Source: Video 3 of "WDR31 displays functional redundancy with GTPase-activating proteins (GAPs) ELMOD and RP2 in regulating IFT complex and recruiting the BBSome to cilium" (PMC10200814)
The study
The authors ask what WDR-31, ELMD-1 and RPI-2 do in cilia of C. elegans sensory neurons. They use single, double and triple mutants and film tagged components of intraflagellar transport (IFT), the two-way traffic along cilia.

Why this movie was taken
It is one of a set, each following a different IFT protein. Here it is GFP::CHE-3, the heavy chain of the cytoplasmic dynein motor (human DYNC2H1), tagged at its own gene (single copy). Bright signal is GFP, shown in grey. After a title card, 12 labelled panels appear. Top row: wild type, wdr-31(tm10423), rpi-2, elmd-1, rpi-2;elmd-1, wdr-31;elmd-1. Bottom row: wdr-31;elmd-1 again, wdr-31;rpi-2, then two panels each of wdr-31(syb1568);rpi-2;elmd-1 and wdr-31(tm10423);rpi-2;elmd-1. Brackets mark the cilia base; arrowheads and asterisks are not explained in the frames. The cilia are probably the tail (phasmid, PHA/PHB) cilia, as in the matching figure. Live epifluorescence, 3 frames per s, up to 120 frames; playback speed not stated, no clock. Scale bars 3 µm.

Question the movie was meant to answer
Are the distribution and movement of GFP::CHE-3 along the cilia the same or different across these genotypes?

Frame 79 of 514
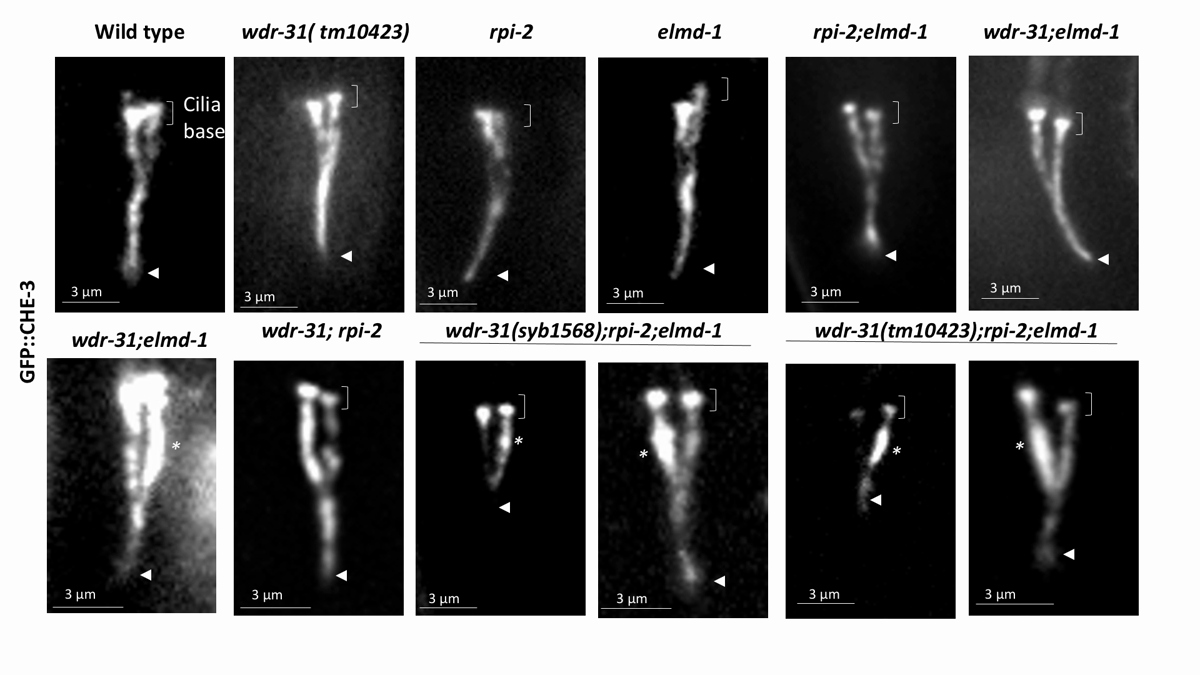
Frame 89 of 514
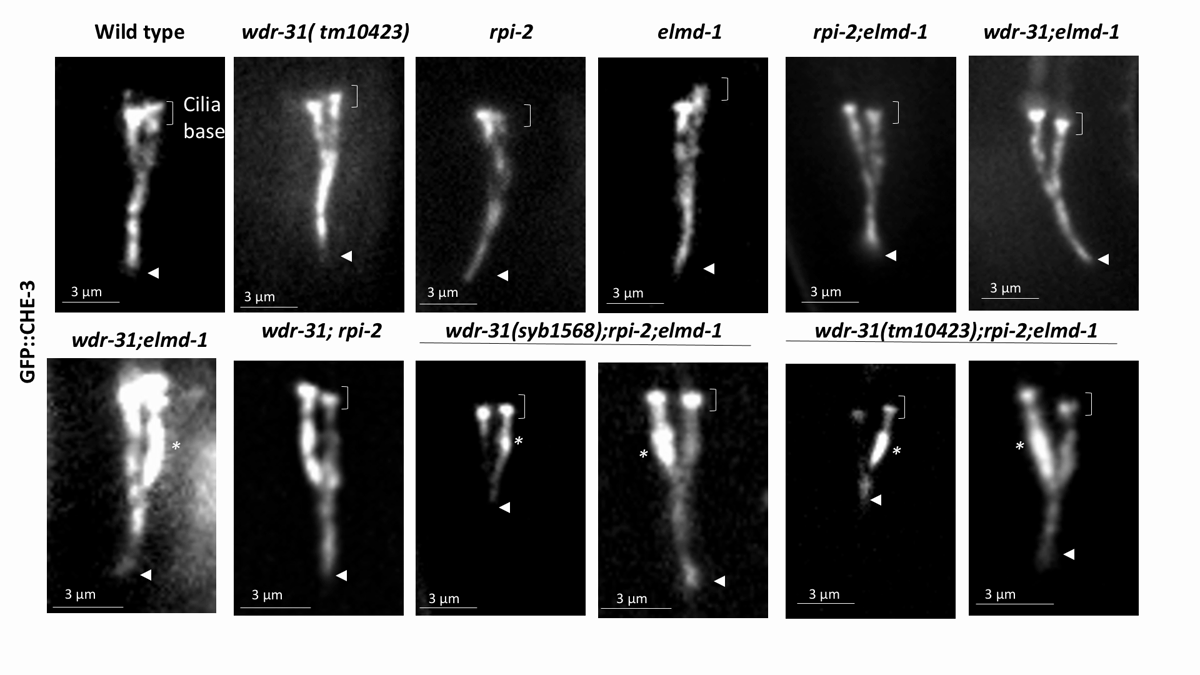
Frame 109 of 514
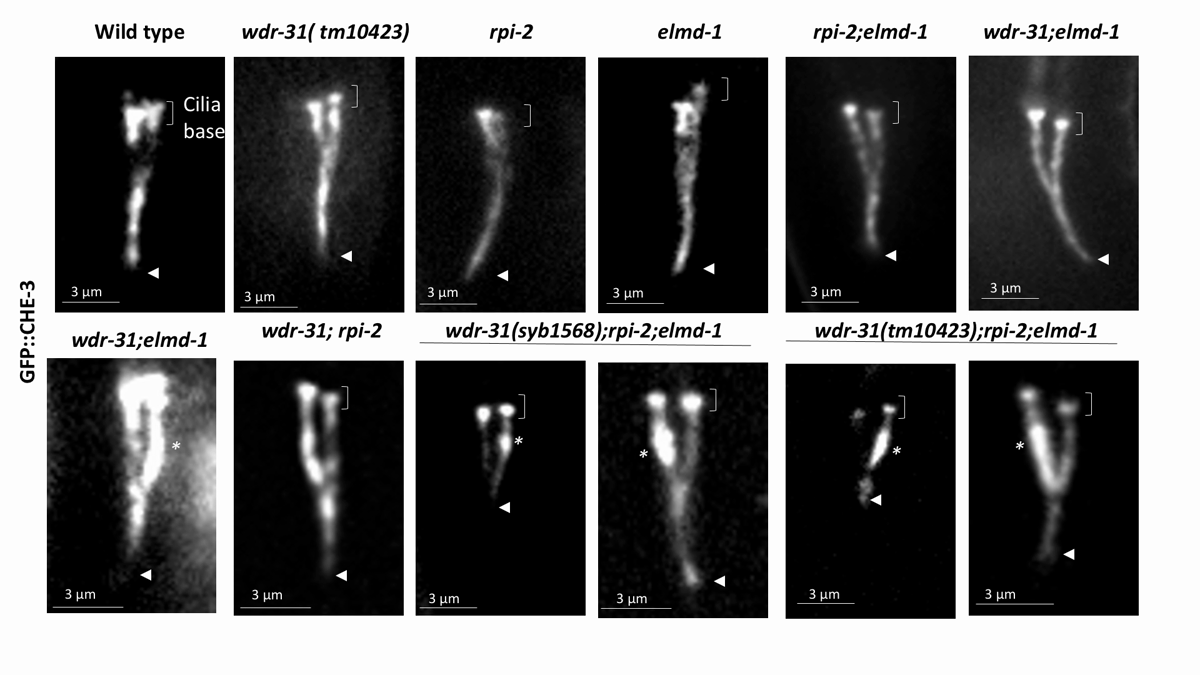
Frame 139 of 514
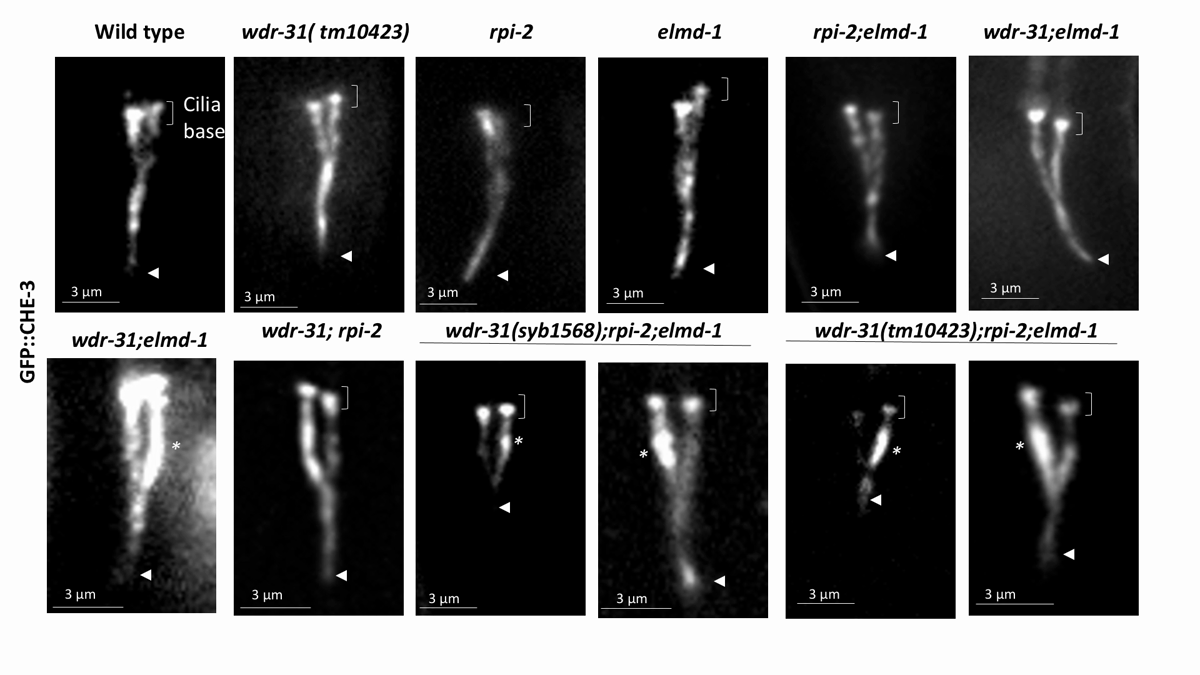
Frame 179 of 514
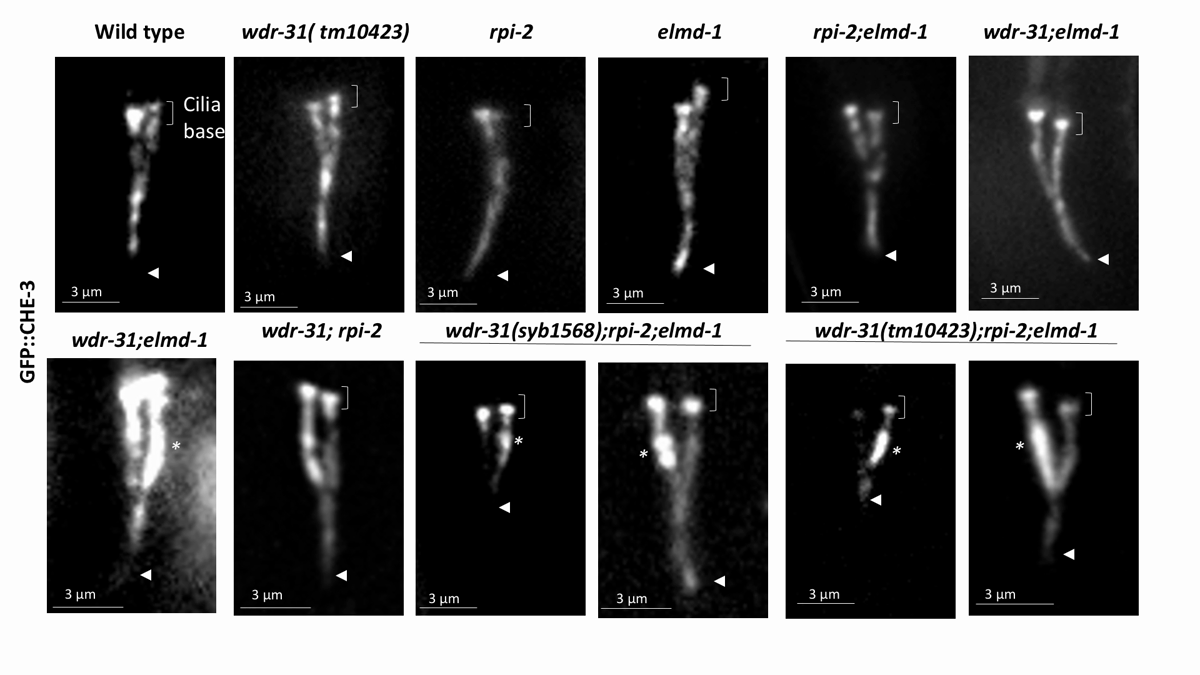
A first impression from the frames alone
Standing dynein-2 pool in the shaft while transport continues around it. Seen: dense CHE-3 stays at the same site through each complete clip. It neither clears nor travels, while beads move in partner cilia and signal changes beyond the pool. Single mutants and rpi-2;elmd-1 show no comparable pool. Both wdr-31 alleles give it in the triple. Inference: the three proteins overlap in letting dynein pass through or leave the shaft, and entry is not blocked. Whether the held motor is outbound cargo, a stalled returning motor, or protein filling a local swelling is unresolved. Saturation hides traffic inside the pool.

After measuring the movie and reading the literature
Motor protein parked inside mutant worm cilia
In all four filmed worms lacking three cilium proteins, the return motor dynein-2 sits in a fixed clump about 2 micrometres into one cilium while motor traffic is still seen on either side of it; the paper already reports and counts such clumps and says the motor's traffic is unchanged.

Dynein-2 brings transport material back from the tip of the cilium. The first reader saw a bright unmoving pool of it in mutant shafts, with traffic around it. The observation is real. The cause is untested: photobleaching, a volume marker and two-colour imaging cannot be done on this movie.

On kymographs of 20 cilium paths I asked how much of the shaft pattern never changes. A fixed pool is present in 4 of 4 triple-mutant panels and 1 of 2 wdr-31;elmd-1 panels: 70-96% of the pattern is static, peaking 1.7-2.8 µm from the base. Of 15 unstarred paths, 13 score 3-39%. Directional movement is found on both sides of 5 of 5 starred pools, but beyond the point where two cilia meet it may belong to the partner, so passage through a pool is not shown.

Several results go against a clean story. The wdr-31;rpi-2 double has weaker fixed bands (62%) and one triple's partner cilium scores 78%. Pool pixels are saturated 26-96% of the time, which makes pools look calmer. The movie loops, so its frame range is not one recording. Drift in one panel gave large, unreliable estimates. A faint IFT-74 cilium without a pool peak scores 66%, so the measure alone is not proof.

The interpretation is partly supported. Redundancy and continued entry agree with the paper's genetics, dye-uptake rescue and unchanged dynein flux. That the proteins let dynein pass or leave is inference. In the IFT-74 movie the single triple-mutant animal has a fixed pool at 1.71 µm (95% static), against 8-37% in wild type and wdr-31;elmd-1, though its brightest mid-shaft pool is at 3.16 µm. This leans towards whole trains, or a swollen region, rather than dynein alone. IFT-140 shows no such pool, but in different animals.

The paper already says this: middle-cilium accumulation in 81% of triples and minor accumulation in 27% of doubles, for both alleles, pictured in Fig. 5A and drawn in Fig. 5H. Fig. 9A shows IFT-74 pools in the shaft and Fig. 9E draws a mid-cilium bulge. Figs 6, 8 and S7 contain no CHE-3 kymograph or speed. Only persistence over 30-48 s and position are added. ift-140 mutants show similar accumulations. The useful next step is unsaturated imaging of CHE-3 with IFT-74 and a membrane marker, with photobleaching.

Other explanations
1) Local swelling that holds several proteins: about 35%, may coexist. For: IFT-74 pool near the same distance; the paper's own model draws a mid-cilium bulge in the mutant (Fig. 9E; Fig. 5H); wider profile in tm2 (0.67 vs 0.45 µm). Against: IFT-140 in another animal has no such pool; width is inflated by saturation, and the other partner profiles were truncated or too dim to compare.
2) Stalled returning dynein only: about 10%. IFT-74 near the same place argues against motor alone, but in a different animal.
3) Saturation, display or focus artefact: about 3% for presence and position (confocal Fig. 5A shows the same one-sided pools). It does explain much of the low variation and smaller fading inside the pool.
4) Drift or overlap of two cilia: overlap can explain the step in wdr-31 alone and perhaps the tm2 partner, not pools in a single cilium. Drift unsettled in syb2 only.

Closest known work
Nearest: PMC10200814 (source, opened): same pools, counts, both alleles, flux statement. Left as new: only the measured persistence over 30-48 s and the distance from the base.
PMC10700107 (opened, passages): ift-140 mutants, ciliary accumulation of IFT-74 and OSM-3; same kind of phenotype, other gene, not CHE-3.
PMC13528428 (opened, passages): WDR-31 domain follow-up; repeats the IFT accumulation summary, no CHE-3 result found.
PMC3112216 (opened, passages): loss of dynein-2 fills short cilia with IFT material.
PMC5331336 and PMC5808637 (abstracts only): normal IFT-dynein dynamics; RP2/Arl3 and tip kinesins.

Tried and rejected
Slower fading of the pool as a sign of protected or renewed protein: confounded by saturation and black-level clipping. Width as proof of swelling: saturated or truncated profiles. Traffic inside the pool: not countable. Peak/median ratio failed to separate unstarred wdr-31;rpi-2 (2.14) from starred wdr-31;elmd-1 (2.06), so the static fraction was used. The first loop cuts for wild type and rpi-2;elmd-1 were wrong and were corrected. In the IFT-74 triple the faint partner cilium also scores 0.66 with no interior pool peak in the window, so a high static fraction alone does not prove a pool.

